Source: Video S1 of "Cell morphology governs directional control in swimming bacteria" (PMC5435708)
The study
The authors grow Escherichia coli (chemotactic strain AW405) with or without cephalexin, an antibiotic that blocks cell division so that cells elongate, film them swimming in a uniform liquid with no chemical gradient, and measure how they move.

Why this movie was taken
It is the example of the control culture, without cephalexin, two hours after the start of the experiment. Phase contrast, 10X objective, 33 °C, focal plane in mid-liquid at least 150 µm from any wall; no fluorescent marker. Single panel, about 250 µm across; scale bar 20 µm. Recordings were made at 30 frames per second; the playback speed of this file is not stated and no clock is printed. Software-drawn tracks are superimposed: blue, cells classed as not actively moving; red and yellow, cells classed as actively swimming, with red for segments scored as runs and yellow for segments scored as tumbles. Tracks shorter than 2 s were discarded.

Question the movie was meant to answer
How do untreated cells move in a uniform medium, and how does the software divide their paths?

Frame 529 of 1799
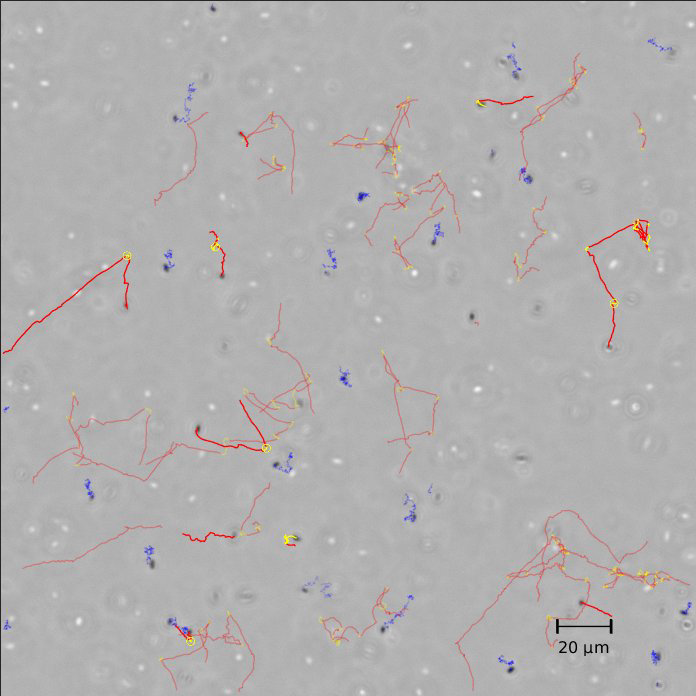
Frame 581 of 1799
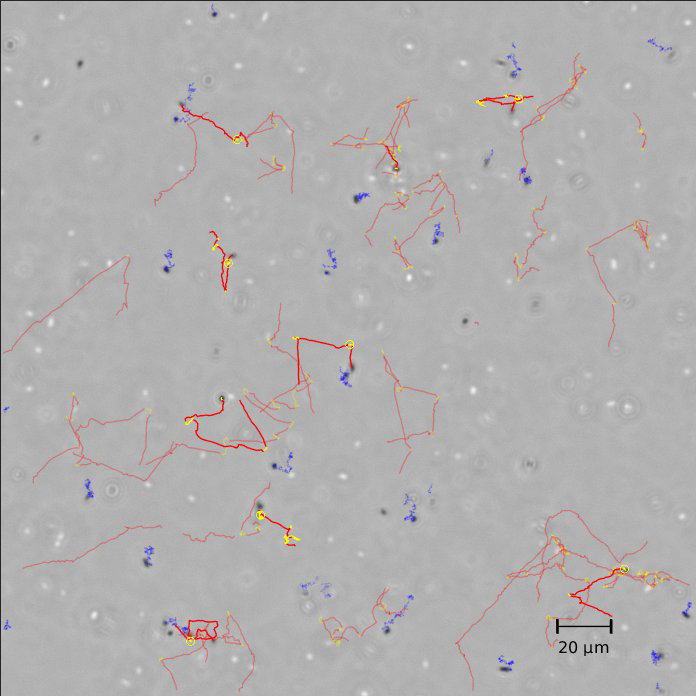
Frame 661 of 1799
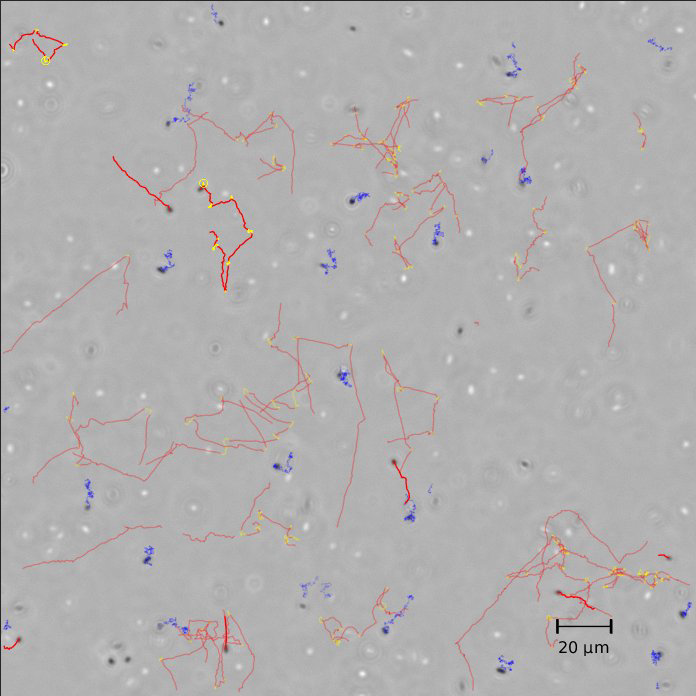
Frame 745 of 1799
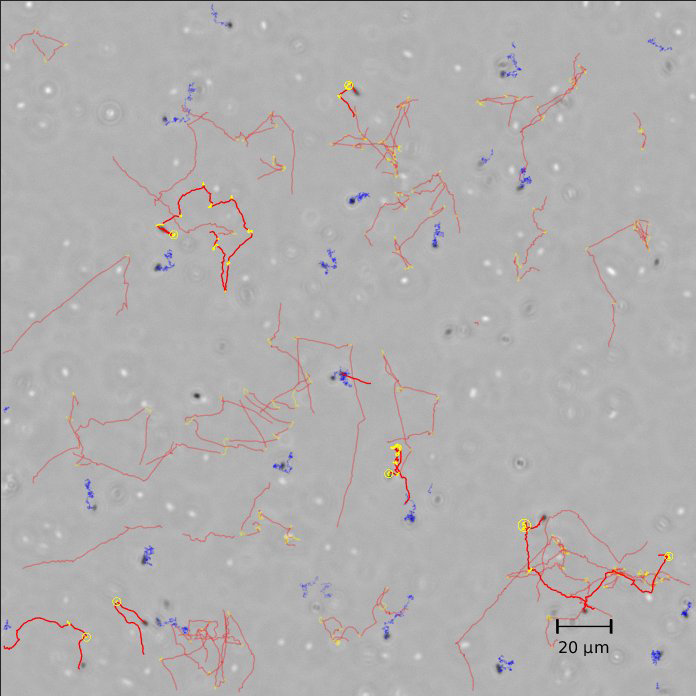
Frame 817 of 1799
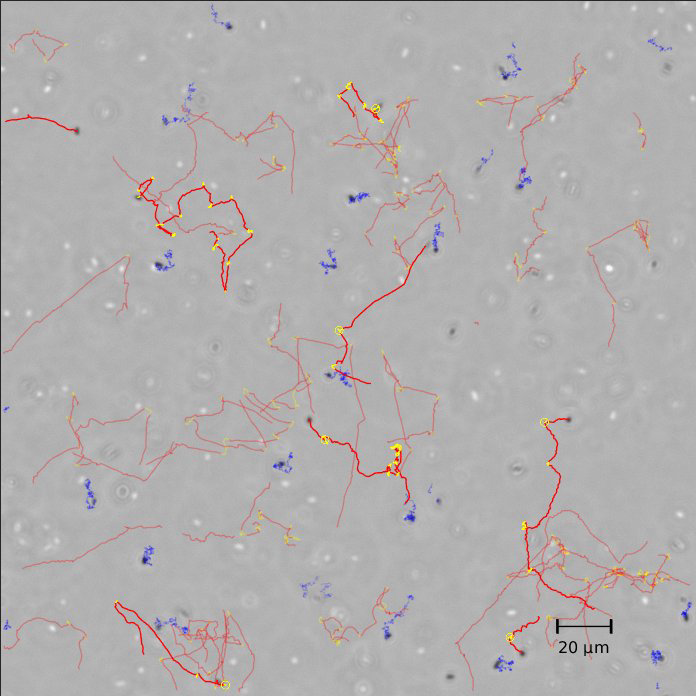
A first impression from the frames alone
A cell classed as inactive becomes an almost endless 'tumbler' that never runs. Frames: a loose inactive track (present by 461-529) and the later tumble-scored track overlap, and a blurred body sits there at 1027. The later track stays within about 10 µm to the end, with only tiny run segments, yet spreads several times faster than the inactive cells. Inference: this may be one bacterium with weak, unbundled or few flagella, or with motors regaining drive. Its steps already looked loose while it was called inactive, so the class change may be a threshold effect rather than an awakening. A third state between motile and inactive would inflate the measured tumble fraction. Localisation noise on a blurred or unusually small body is the main alternative.

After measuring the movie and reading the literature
A jittering cell changes label, not motion
One untreated E. coli cell out of a whole movie spreads about three times faster than the drifting cells around it but does not swim in lines, and the software changes its label from inactive to tumbling without a detectable change in how it moves.

The cause of this cell's motion cannot be tested here: flagella and motors are invisible, and the finding is one cell in one control movie.

Most cells in the movie either swim in straight pieces or drift. One body in the lower centre does neither. It carries blue (inactive) pieces until about frame 630, defocuses, returns, and from about 1045 carries a dense tumble-coloured track. My stricter tracker lost it at one dim frame, 709, but forward and backward tracking agree in 208 of 208 frames and the defocused body can be seen throughout the gap region. It is very probably one body.

Before the label changed it already moved more than inactive cells: 6.5-7.3 µm² in one second, against a median of 1.6 over 184 blue tracks. Its diffusion coefficient is about 1.5 µm²/s; a simulated passive cell stays under 0.74. Among 58 long tracks, 3 reach 1.3 or more, each with a likely tracker swap. Equally dim cells diffuse normally, and its contrast is that of an ordinary cell.

Several measurements speak against a strong claim. The excess is uneven, 1.66 early and 1.08 later; the last ten decoded-frame seconds' worth of data before 1045 is too short to use, and its displacement flattens. Track extent is matched by 4-5 of 58 long tracks. After 1045 the overlay hides the body; extent and coverage fit about 1.1-1.8, but 0.75 is not fully excluded. No rise at the label change is detected, though a twofold one could be missed.

The Methods make an active cell either running or tumbling, and anything else inactive if its step variance is Brownian. My simulation of the smoothed test places this cell just below the limit and does not by itself reproduce the active call; it does show that a non-directional diffuser is scored mostly as tumbling. The yellow colour therefore does not show clockwise motors.

A weakly propelled or nearly always tumbling cell is the likeliest reading. Large individuality in tumble bias and diffusion among clonal E. coli is published (PMC5012591). The source paper's text passages, Figs 1-4 and S2 do not show this cell or an intermediate class. Neither of the 2 treated movies has an equivalent, but they are not like-for-like. Its effect on mean tumble times was not measured. This is a minor case, useful as a caution about two-state scoring.

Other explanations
1. Awakening near 1045 (about 5%). For: label changes. Against: fast spread already before it, no rise detected; a change smaller than about twofold could be missed.
2. Localisation noise on a blurred body as the whole cause (about 10%). For: short-lag offset 0.23-0.9 µm²; MSD flat in 941-1045. Against: over 421-1042 the excess grows to 2 s; the 421-706 stretch alone gives 1.66; equally dim cells have normal D. Noise may still help tip the classifier.
3. Small passive particle or minicell (about 10%). For: after 1045 alone, D 0.75-1 is allowed, and 1.08 in 712-1042. Against: D 1.5 needs radius about 0.19 µm (my Stokes-Einstein calculation, 33 °C), but contrast is that of an ordinary cell.
4. Two bodies (about 5%). Lowered by forward/backward agreement in 208/208 frames and by; neighbours within 14 px in 53 frames leave some doubt.
5. Dividing pair or clump (about 10%). For: some defocused frames show a two-lobed spot, which defocus of a rod could also give. Not resolvable at 10X.

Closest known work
Nearest: PMC5012591 (opened in passages): thousands of clonal wild-type E. coli at 10X; tumble bias mode 0.2, SD 0.093, few above 0.4; single-cell diffusion coefficients vary more than tenfold, and over four decades when CheR/CheB are varied. Same: individuality in tumbling and spreading. Differs: no one cell crossing from inactive to active label. What is left as new is only this single labelled example.
PMC3917375 (opened in passages): optically trapped cells; cells with one curly-1 clockwise flagellum still tumbled 82% of that time. Same: a motor state that could hold a cell tumbling. Differs: trapped, no diffusion measured.
PMC4659942 (opened in passages): AW405 in 3D; bimodal speeds, lower peak attributed to diffusing immotile bacteria, motile above 17 µm/s median. Same: speed split. Differs: no intermediate class in passages read.
PMC3329434 (abstract only) and PMC8291660 (abstract only): tumbles as active rotational diffusion and as erratic motion in place.

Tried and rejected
Awakening. Pure noise. Debris by size. Drift. Frame repeats. Siblings: a cell near (92, 491) was two bodies under my tracker; (599, 436) has D 1.55 but starts beside a swimmer; a cell near (480, 320) has D 0.8-1.1 in four windows and carries no blue or yellow, only a short red stub, so a moderate second case remains possible. Extent as proof was dropped: 4-5 of 58 long tracks match it. Full reproduction of the active call by simulation failed at D 1.7. Tracking under the yellow overlay and body angle were not possible.

